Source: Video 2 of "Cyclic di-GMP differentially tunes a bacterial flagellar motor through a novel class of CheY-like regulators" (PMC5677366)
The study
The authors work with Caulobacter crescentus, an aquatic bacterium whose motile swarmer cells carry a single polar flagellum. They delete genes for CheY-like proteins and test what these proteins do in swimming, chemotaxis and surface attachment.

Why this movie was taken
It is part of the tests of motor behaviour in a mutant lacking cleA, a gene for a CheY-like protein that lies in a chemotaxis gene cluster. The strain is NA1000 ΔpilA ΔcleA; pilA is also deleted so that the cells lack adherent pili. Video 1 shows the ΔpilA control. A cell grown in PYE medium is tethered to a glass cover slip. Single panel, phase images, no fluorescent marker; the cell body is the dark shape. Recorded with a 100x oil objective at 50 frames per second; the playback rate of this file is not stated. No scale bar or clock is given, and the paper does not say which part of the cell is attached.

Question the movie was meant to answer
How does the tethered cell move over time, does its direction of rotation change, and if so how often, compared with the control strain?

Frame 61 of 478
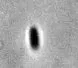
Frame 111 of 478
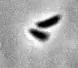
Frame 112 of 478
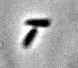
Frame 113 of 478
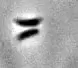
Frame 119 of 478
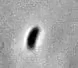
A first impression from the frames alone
Clockwise run lengths are narrowly distributed, as if the fast state ends on a timer. Seen in frames, using the reversal frames in the notes: the complete clockwise runs last about 15, 16, 11, 9, 17, 14, 12, 15, 10, 10, 9, 16, 7 and 17 frames. Their mean is about 12.7 frames (0.25 s at 50 frames/s) and their coefficient of variation is about 0.27. Established: a switch with one random step gives exponential dwell times, with a coefficient near 1 and many short and some long runs. Missed reversals shorter than about 40 ms could remove the short end, but not the long end, and no run exceeds 17 frames. Counterclockwise runs are much broader (9-63 frames, coefficient about 0.7). Inference: leaving the fast state may need several steps, for example build-up or release of a regulator on the rotor, a slow conformational spread, or strain stored in the hook or tether. The run covers from 0.9 to about 3 turns, so a fixed turn count is a weaker fit than a fixed time.

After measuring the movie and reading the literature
Fast spins of a tethered bacterium last alike
In one tethered Caulobacter cell lacking CleA, all 14 complete fast clockwise spins lasted 0.14–0.34 s, too similar for a switch that ends a spin in one purely random step, but the single control cell did not repeat this, similar peaked spin times are already known in bacterial motors, and the cause was not tested.

First, what speaks against a wide claim. There is one mutant cell and one control cell. The control does not repeat the narrow distribution: 4 of 5 fast runs last 10-14 frames, but one lasts 38, and its spread is larger than the mutant's (P=0.004). Load, faster recording and more cells could not be tested.

A flagellar motor that leaves a state by one random step gives exponential dwell times: many short runs and a few long ones. The first reader saw that this cleA mutant cell's fast clockwise runs are instead all alike. That holds. I tracked the centroid about its pivot through all 478 frames, correcting by hand six frames with a passing cell. All 14 complete clockwise runs last 7-17 frames, mean 0.25 s, coefficient of variation 0.26. The 14 counterclockwise runs last 9-63 frames, coefficient 0.73. Leaving out any run, or the two with hand-placed frames, gives 0.23-0.27; the halves give 0.20 and 0.33.

Missed short reversals were the main worry. Inserted two-frame events are mostly recovered, single-frame ones in 57-85%. Sensitive thresholds do find clockwise jogs of at most 40 degrees, and counting them all raises the coefficient to 0.60. They are smaller than one ordinary fast frame step and the largest follows a collision, so I treat them as jitter. Simulated random switching gave 0 of 1,143 traces as narrow. A dead time followed by one random step is the strongest rival: a shift-free test disfavours it (P about 0.005), but with a seven-frame dead time the coefficient test alone gives P=0.036. No P value is corrected for choosing the direction afterwards.

So more than one step probably ends the fast state in this cell. A timer is not shown. Time and angle cannot be separated (coefficients 0.26 and 0.32), no preferred angle appears, and regulator binding, conformational spread and hook strain are untested.

The source paper reports only that tethered cleA cells reverse more often; its motility figures plot reversal rate and speed of swimming cells. Peaked dwell times are established: Vibrio's polar motor has a refractory period and first-passage intervals, narrower in one direction, and Caulobacter intervals peak near 1 s. I also recall a 2015 Caulobacter first-passage study that I could not open.

This is a real feature of one cell and a new case of a known kind. What is left as new is how narrow one direction is, with a hint, from one cell per strain, that the mutant's slow runs are shortened while fast runs are not.

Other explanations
1) Refractory period of about 6-7 frames, then one random step (about 15-20%). For: no run is shorter than 7 frames CW or 9 CCW; it fits CCW; a 7-frame dead time gives P=0.036 by CV. Against: shift-free P=0.004-0.007, skew -0.07 (P=0.011). 
2) Plain exponential with missed short events (about 3%). For: counting all 12-15 deg jogs gives CV 0.60; 1-frame events can be missed. Against: 0 of 1,143 HMM simulations; events of 2 or more frames are detected; no run exceeds 17 frames. 
3) Mechanical: tether or hook strain or surface contact ends a run after a set rotation (about 5% alone). For: time and turns are not statistically separated. Against: turns are no less variable than time, no preferred angle. No load test is possible. 
4) Chance from picking one direction in one cell (about 5%). For: post-hoc choice, control does not repeat. Against: P=0.008 for CW versus CCW, leave-one-out CV 0.23-0.27. 
5) Aliasing: 14 steps exceed 120 deg; I judge it unlikely to set the run boundaries, but no faster recording exists to exclude it.

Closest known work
Nearest opened: PMC4640873, V. alginolyticus, single polar flagellum: forward and backward intervals peaked at about 0.27 and 0.37 s, refractory period, inverse-Gaussian first-passage fits. From its Table 1 with CV = sqrt(tP/tD) I computed 0.69-0.77 forward and 0.44-0.50 backward. Same: peaked, one direction narrower. Different: species, pooled cells, less narrow. Left as new: only how narrow one direction is (0.26) in one cleA mutant Caulobacter cell. 
PMC7568532 (opened): Caulobacter solitary cells and rosettes; time between switches peaks at about 1 s with negligible difference by direction. Same organism, slower, no cleA mutant. 
PMC11838781 (opened): cites peaked CW and CCW intervals in flagellar motors (Korobkova 2006, Wang 2017), needing a non-equilibrium switch. 
PMC13584743 (opened): P. aeruginosa review; polar tethered cells rub on the surface, which is a caution here. 
Not opened, recalled only: Morse et al. 2015 PRL, first-passage statistics of Caulobacter motor switching, tethered and free, one direction more sharply peaked; not found by search. If recalled correctly it is the nearest precedent.

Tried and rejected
Automatic centroid at overlaps (wrong in about six frames; dropping the two affected runs leaves CV 0.25). Fixed turn count or preferred angle as the cause: no support, but time and angle are unresolved. Memory between runs: successive CW runs rho=-0.47, P=0.10; CW with neighbouring CCW runs rho about 0.1. Missed brief reversals. The control was expected to help but does not repeat the narrow distribution, at half the frame rate and with 5 runs.

